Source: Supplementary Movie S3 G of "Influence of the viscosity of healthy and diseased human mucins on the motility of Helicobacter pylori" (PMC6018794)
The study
The authors film the stomach bacterium H. pylori, strain J99 wild type and a mutant lacking the adhesins BabA and SabA, in broth, pig gastric mucin and mucins purified from human stomach surface, glands and one tumour. They track the bacteria, and separately track small particles to measure the mucins' flow properties.

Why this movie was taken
It is the sample video of wild-type J99 in HM5T, mucin isolated from a human gastric adenocarcinoma and used in solution at 15 mg/ml, with bacterial culture added at 10% by volume. It is a single-panel phase contrast view (40x objective, no fluorescent marker), taken at room temperature mid-way between slide and coverslip. Frames are about 0.03 s apart (33 per second); the printed clock runs from 0.03 to 9.00 s. Scale bar 15 µm. The incubation time (45 min, 2 h or 24 h) and the pH of this sample are not stated.

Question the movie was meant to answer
Do the bacteria swim in this mucin, and if so, how many, how fast and along what kind of paths?

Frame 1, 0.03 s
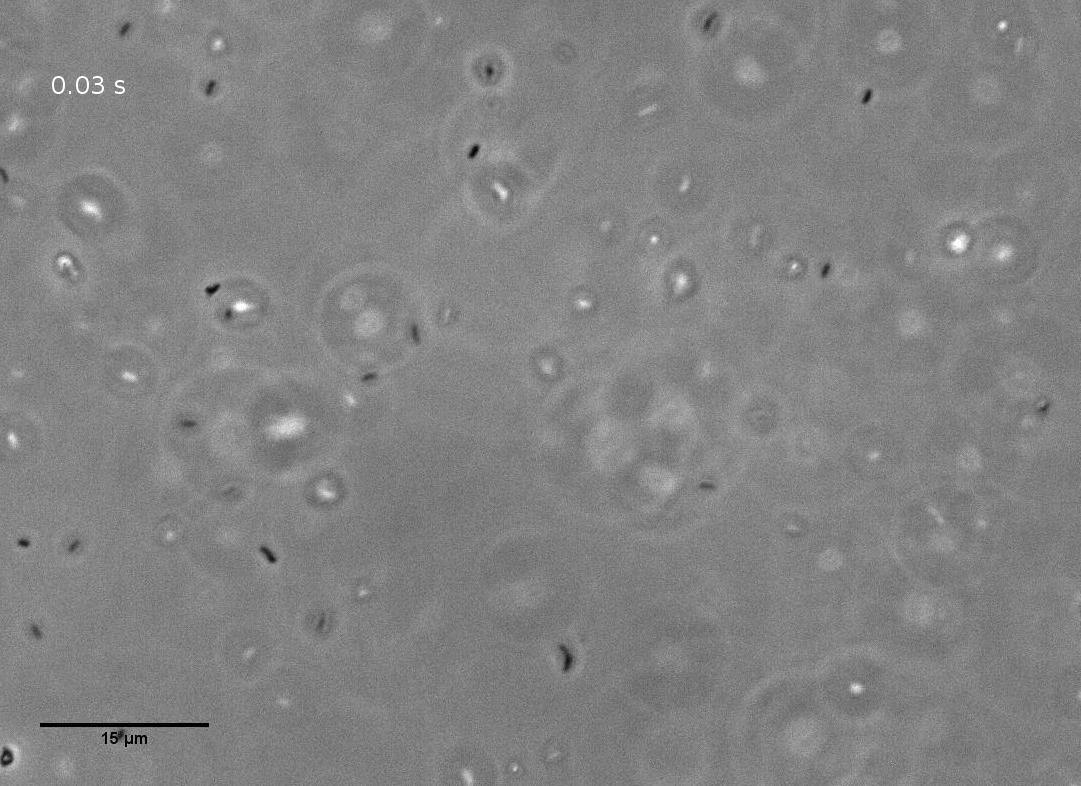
Helicobacter pylori J99 cells are suspended in dissolved tumour mucin, mostly as single short rods about 1.5 to 2.5 µm long; one is visibly curved, consistent with the species' helical body. Each swimmer normally carries a bundle of sheathed flagella at one pole, too thin to resolve here. Proton-driven motors turn the bundle, the body counter-rotates, and reversing the motors makes the cell back up or change course.

The mucin, long glycoproteins dense with sugar chains, can hinder this in two ways. Its entangled chains raise viscous drag, and its glycans can bind the adhesins BabA (Lewis b-type structures) and SabA (sialylated Lewis structures), both present in this wild type. Tumour mucins often have altered glycans, so the experiment asks how many cells still swim, how fast and along what paths. In other work, acid gels gastric mucin and the bacterium's urease can reverse this, but the pH here is not stated.

At this moment the cells occupy many depths: sharp dark rods lie near focus, while bright, ringed bodies are probably cells above or below it. Most stand apart, with a few close groups that may be overlaps in depth or small clumps. One frame cannot separate swimmers from drifting or tethered cells.

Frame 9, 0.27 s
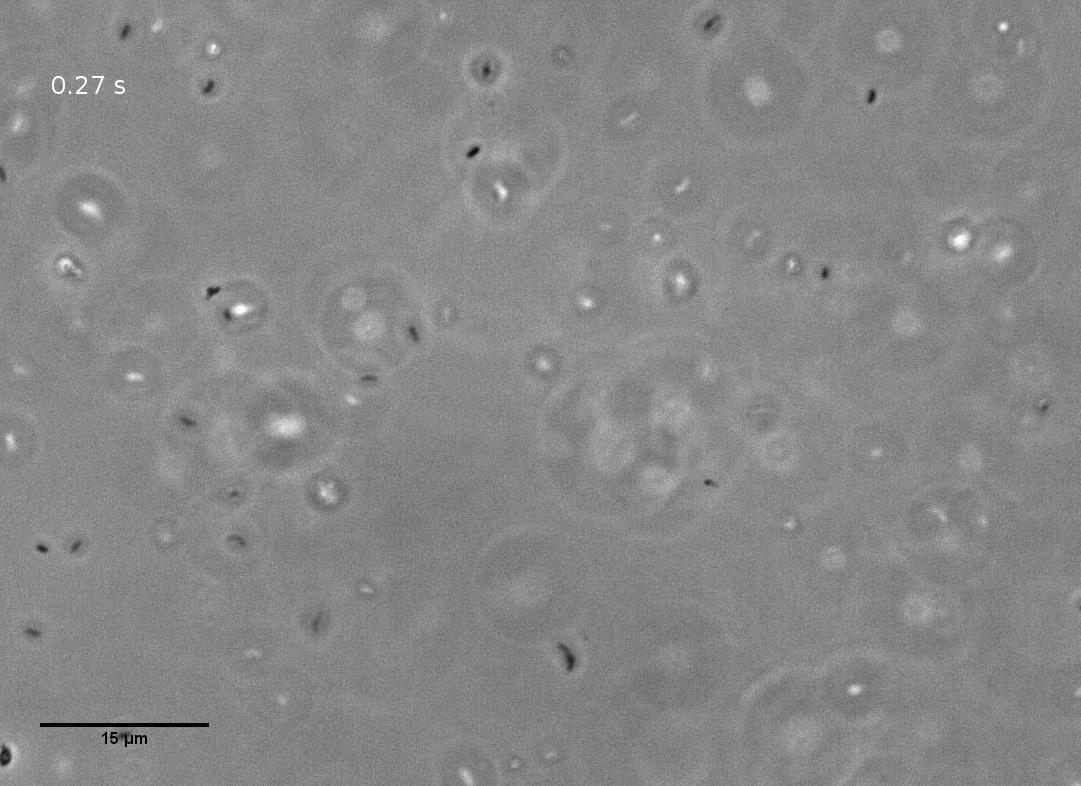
A minority of the *H. pylori* cells are swimming, so this tumour mucin does not stop flagellar propulsion. The fastest clear example, in the lower left part of the field, covers about 3 µm in 0.24 s (roughly 13 µm/s) along a nearly straight path. Its body changes tilt as it goes and then blurs into a ringed image, so it is probably also leaving the focal plane; the rocking fits a body counter-rotating against its flagella, though the frame rate may undersample that spin. A neighbour closer to the field edge advances about 1.7 µm (7 µm/s), and a few out-of-focus cells shift steadily by about 2 µm.

These cells head in different directions, which argues against bulk flow. Most others move under about 0.5 µm or only turn in place, within what Brownian motion could produce. They may be idle, hindered or bound to mucin through BabA or SabA; this interval cannot tell which. No swimmer clearly reverses.

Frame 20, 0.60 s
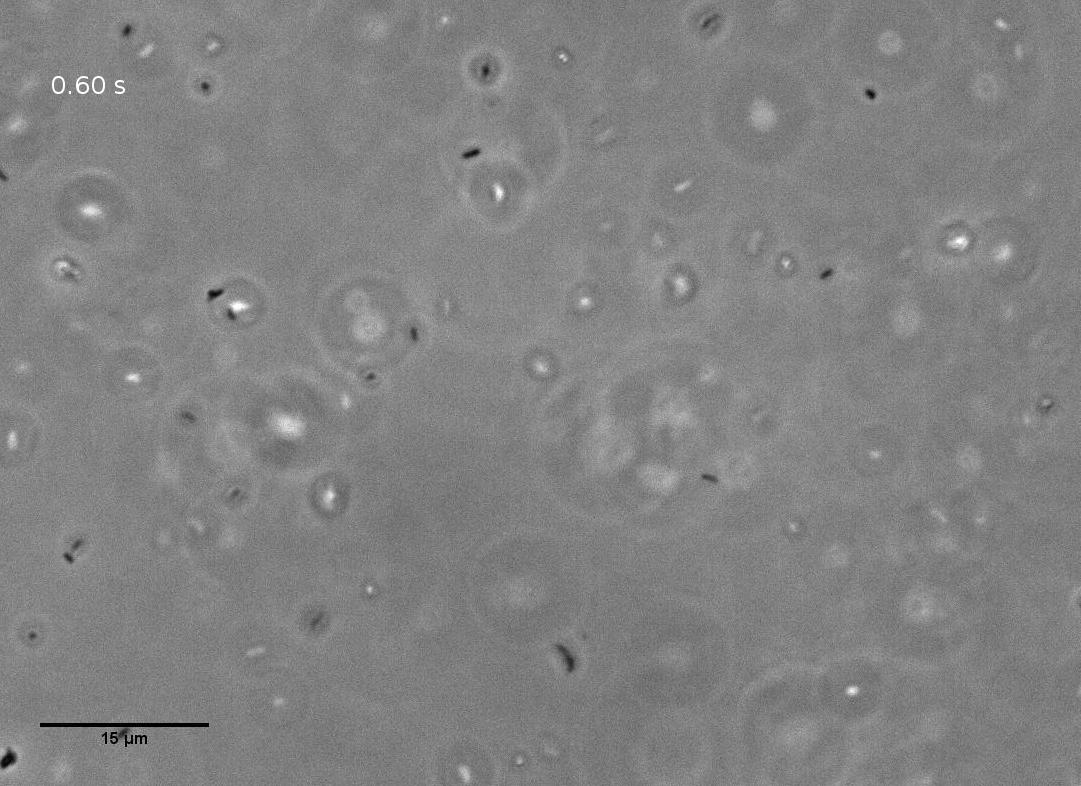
The same *H. pylori* swimmers keep propelling themselves along smooth, nearly straight paths, so flagellar thrust through this mucin is sustained. The cell nearer the left edge advances about 2.5 µm (7 to 8 µm/s) and ends beside an almost stationary neighbour; whether they touch or only overlap in depth is unclear. The faster cell covers roughly 4 µm (about 12 µm/s) while fading from focus, so its true three-dimensional speed is probably higher. Right of centre, two out-of-focus cells also travel steadily, at about 7 and 11 µm/s in different directions. None clearly stops or reverses, but 0.33 s is a short sample of a run.

Most cells remain in place, yet several change tilt: rods shorten into dots as they turn end-on, or lengthen as they turn side-on. Thermal rotation could explain this, as could weak motor activity. It argues against a mucin network locking these bodies rigidly, but a flexible adhesin tether could still let a cell pivot.

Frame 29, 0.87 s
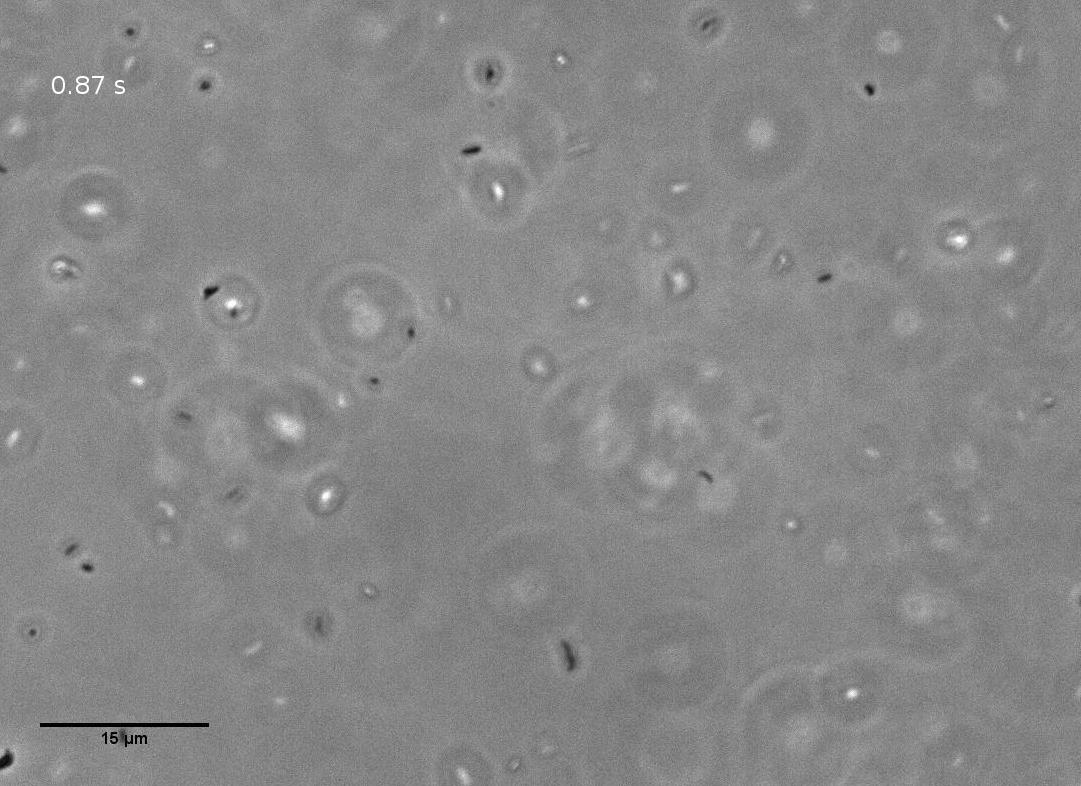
The swimming *H. pylori* J99 cells keep driving themselves through the tumour mucin, with no clear stop or reversal so far. In the lower left, the swimmer that had come close to a near-stationary neighbour appears to get past it. The two bodies, about 1.4 µm apart at 0.60 s, are now about 2.2 µm apart, and one cell has moved off at roughly 7 to 9 µm/s (their overlap blurs which is which). If they touched at all, they did not stick.

Out-of-focus cells also travel steadily: one right of centre at about 11 µm/s, another in the lower left at about 12, one above the centre at about 9, and one in the upper right at about 6. Their headings differ, so flow cannot explain them. The spread of speeds may reflect differences in flagellar drive, local drag or unseen vertical travel.

Most other cells, including the large curved one, shift under 0.5 µm or only turn slightly. That still does not separate idle cells from cells loosely tethered to mucin.

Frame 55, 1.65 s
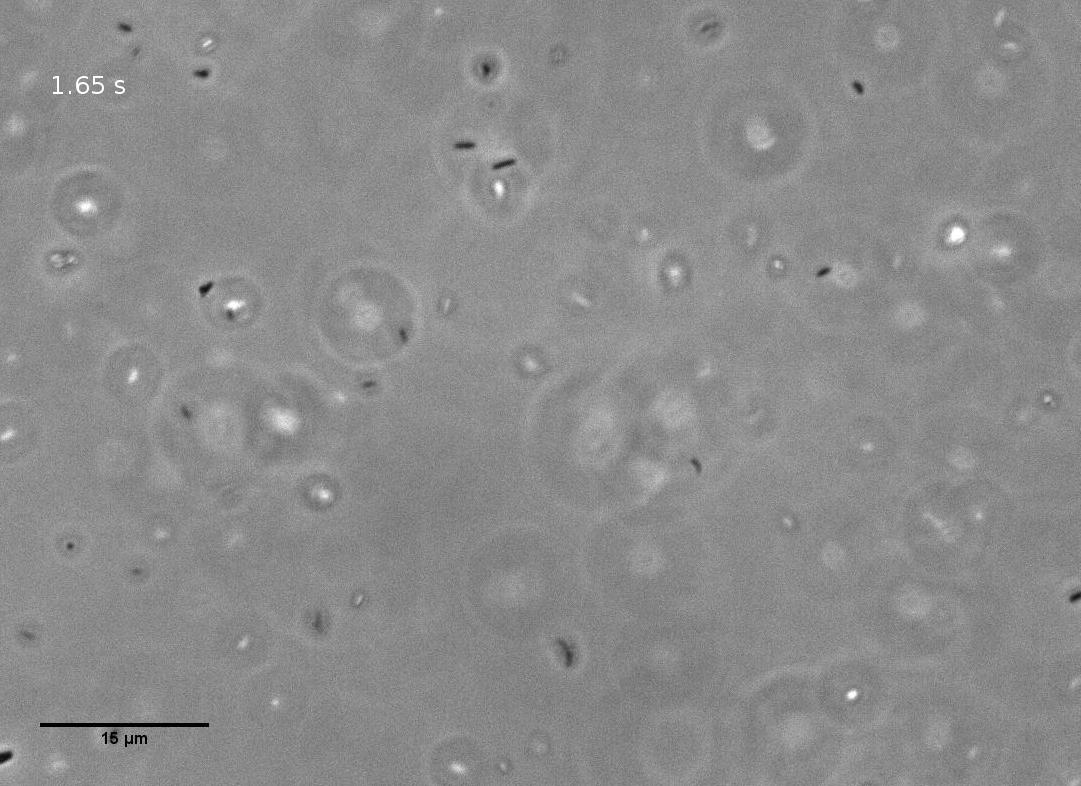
Two *H. pylori* cells switch state, one from rest to running and one from running to rest, so swimming and immobility in this tumour mucin are interchangeable. Above and right of centre, a cell barely moves until about 1.2 s, then swings its long axis and runs at roughly 20 µm/s along a gently curving path, until it overlaps the image of a large out-of-focus cell. That is the fastest run so far. Its motors may have resumed, or an adhesin bond may have released; the movie cannot separate these.

At lower right, an out-of-focus swimmer runs about 5 µm at 14 µm/s, then at about 1.14 s backs up along the same line for 2 µm at 8 to 9 µm/s and stops by about 1.4 s, its axis then nearly steady. This is a reversal rather than a collision recoil, since it retraces its path over several frames. In other work *H. pylori* swims about 1.6 times faster pushing than pulling (PMC7834020), matching this drop in speed, and its bundle can come apart between runs (PMC10058440), which may explain the stop.

Other swimmers continue: one above centre moves about 7 µm (9 µm/s) into focus, and an out-of-focus cell right of centre holds about 11 µm/s over 8 µm. The lower-left pair separates fully, so they did not stick. Most others only turn or shift by up to about 1 µm.

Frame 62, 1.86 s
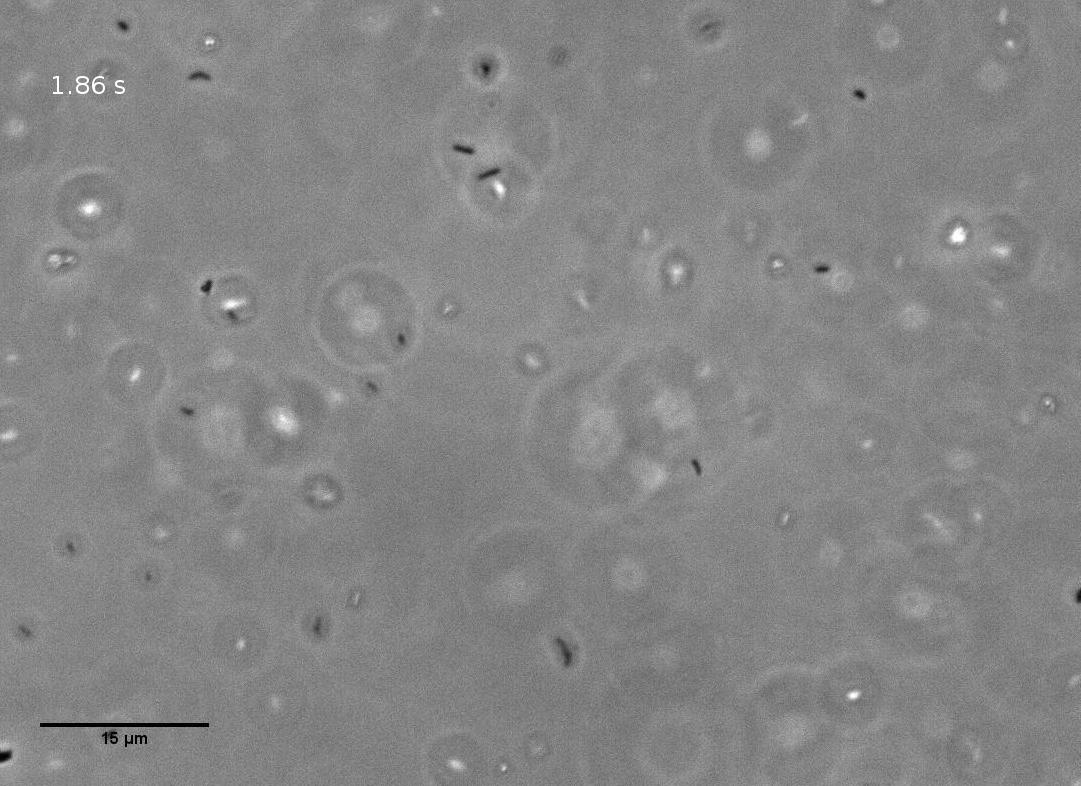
The *H. pylori* cell that started swimming from near rest keeps its fast run, so its flagellar drive has lasted well beyond the initial jump. It emerges from the image of the large out-of-focus cell and moves on about 4 µm at 18 to 19 µm/s with its long axis along the path. Keeping speed and heading across the overlap suggests the two cells lie at different depths. This sustained travel fits resumed motor activity better than recoil of a stretched tether, though a tether may still have broken first.

The out-of-focus swimmer right of centre also continues at about 10 µm/s. The cell above centre covers about 1.5 µm (7 µm/s) and passes a nearly stationary neighbour, and the lower-left swimmer makes about 5 µm/s. None clearly reverses.

Most other cells only jiggle or turn. One near the upper left rolls to show a shallow arc, revealing its curved body without net swimming, which thermal rotation could explain.

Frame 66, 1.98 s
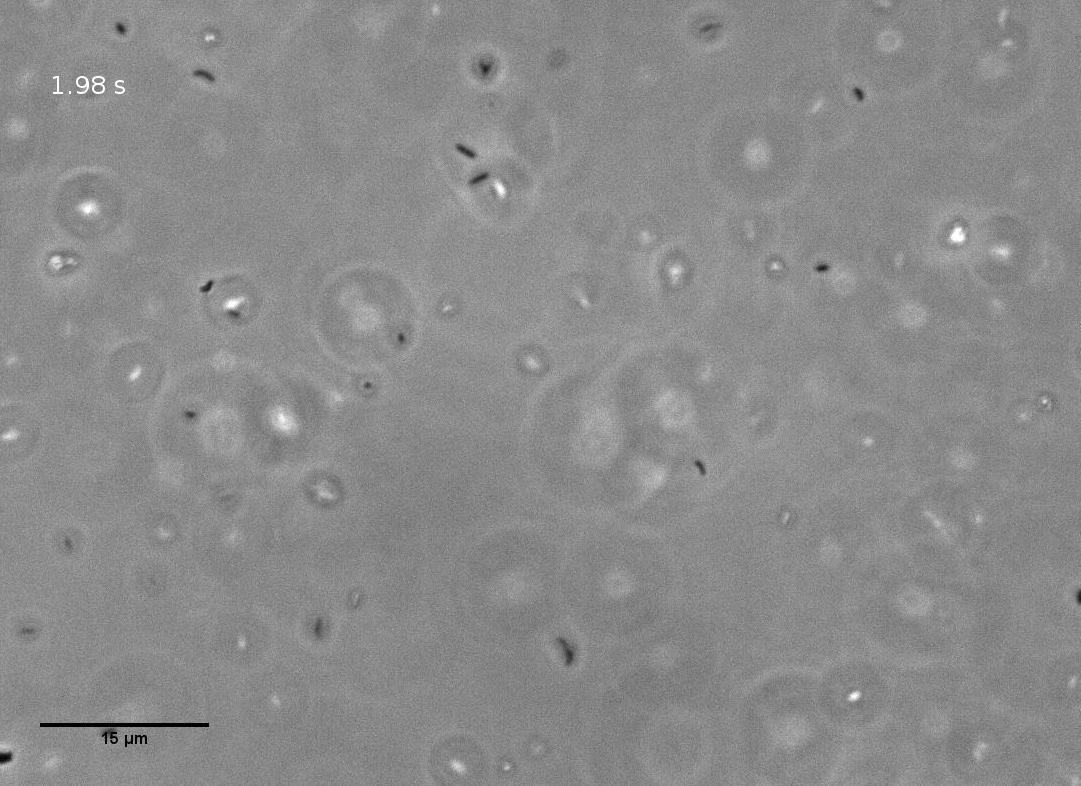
The fastest *H. pylori* swimmer, the cell that started from near rest, now shows how its propulsion works as well as how far it carries the cell. Over 0.12 s it advances about 2 µm (16 to 17 µm/s, similar to before given the short interval) while its long axis rocks back and forth by tens of degrees, sometimes between successive frames, without leaving its path. The swimmer above the centre rocks similarly, by less, as it makes about 9 µm/s past its nearly stationary neighbour. Such wobble is expected when a slightly off-axis body counter-rotates against its flagellar bundle, although 33 frames per second is probably too slow to give the true spin rate.

That neighbour only drifts slightly and tilts more gradually, as thermal rotation would produce. The out-of-focus swimmer right of centre also continues, at about 12 µm/s. No swimmer reverses, and most other cells merely turn or shift slightly.

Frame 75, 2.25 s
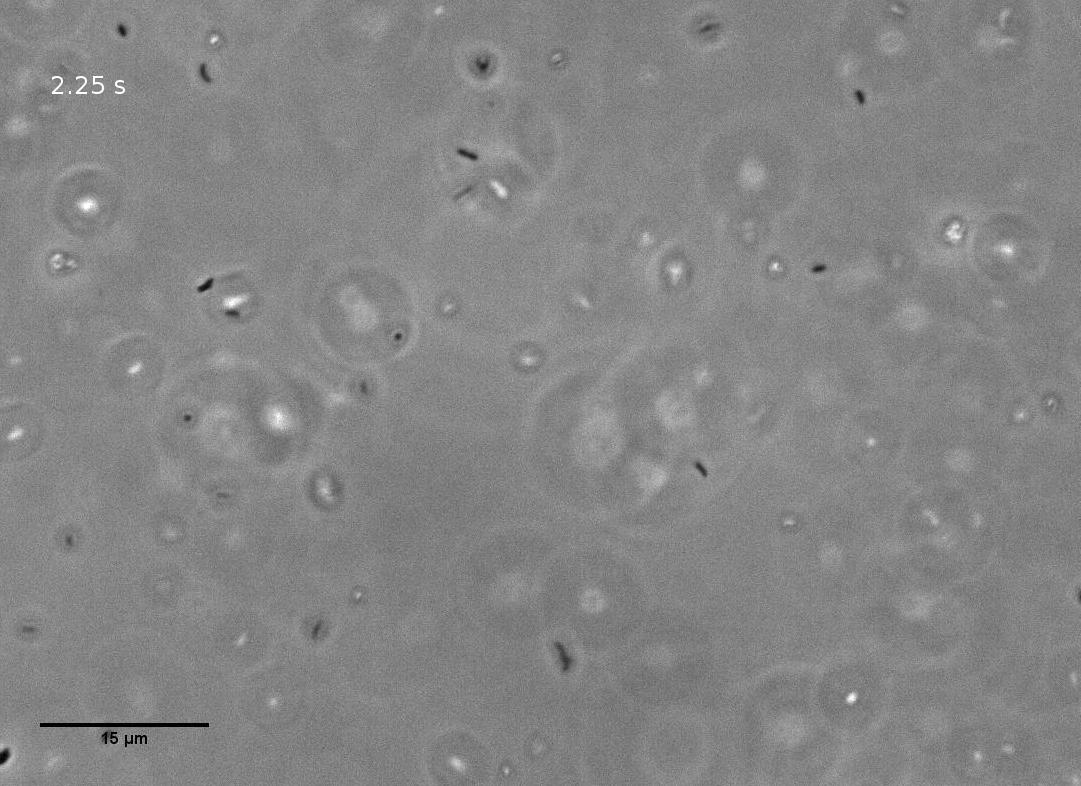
The swimming *H. pylori* cells sustain flagellar thrust, and the cell that started from near rest has now held its fast run for about a second. It covers another 4 µm or so (about 16 µm/s) toward the upper right, while its image blurs from a rod to a diffuse spot. It is probably leaving the focal plane, so this speed is likely an underestimate and no evidence of slowing.

The swimmer above the centre advances about 1.8 µm (7 µm/s), clears its nearly stationary neighbour and also fades. Passing so close without sticking or deflecting shows no capture between these cells. An out-of-focus cell below the centre keeps about 10 µm/s. None clearly reverses.

Among non-swimmers, the curved rod near the upper left pivots by roughly 40° while its centre barely moves. That fits thermal rotation, weak motor activity or swivelling on a flexible tether, but not rigid caging by mucin.

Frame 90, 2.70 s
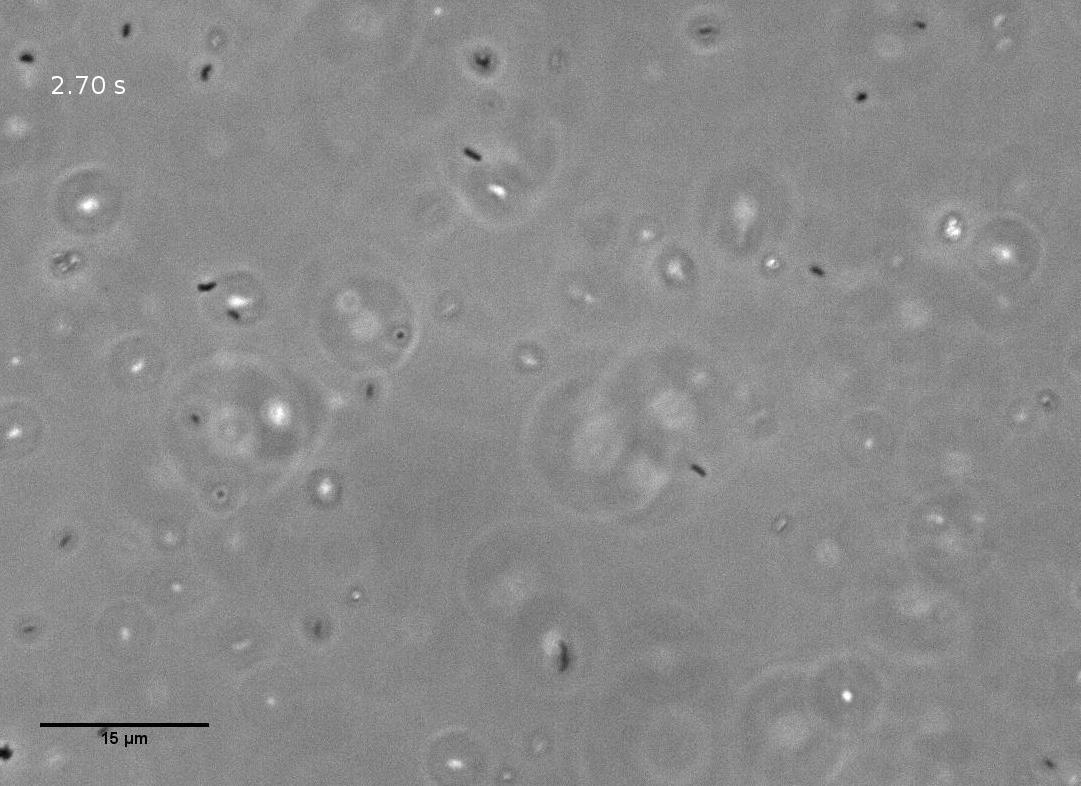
Several *H. pylori* cells keep swimming through the tumour mucin, without a clear reversal in this interval. The out-of-focus cell below the centre travels about 5 µm at roughly 12 µm/s on a nearly straight path until its image overlaps that of the large curved cell. That cell's centre does not shift, so they are probably at different depths rather than colliding.

A strongly defocused cell right of centre moves steadily at about 7 to 8 µm/s past small neighbours that barely move, which argues for propulsion rather than local flow. The swimmer above the centre holds about 7 µm/s as it fades. In the upper right, a cell sharpens into a dark rod while moving about 2 µm sideways (5 µm/s), so it is also crossing depths and its true speed is probably higher.

The non-swimmers still pivot nearly in place, and one at lower left turns end-on. Their bodies therefore remain free to rotate, whether idle or loosely tethered.

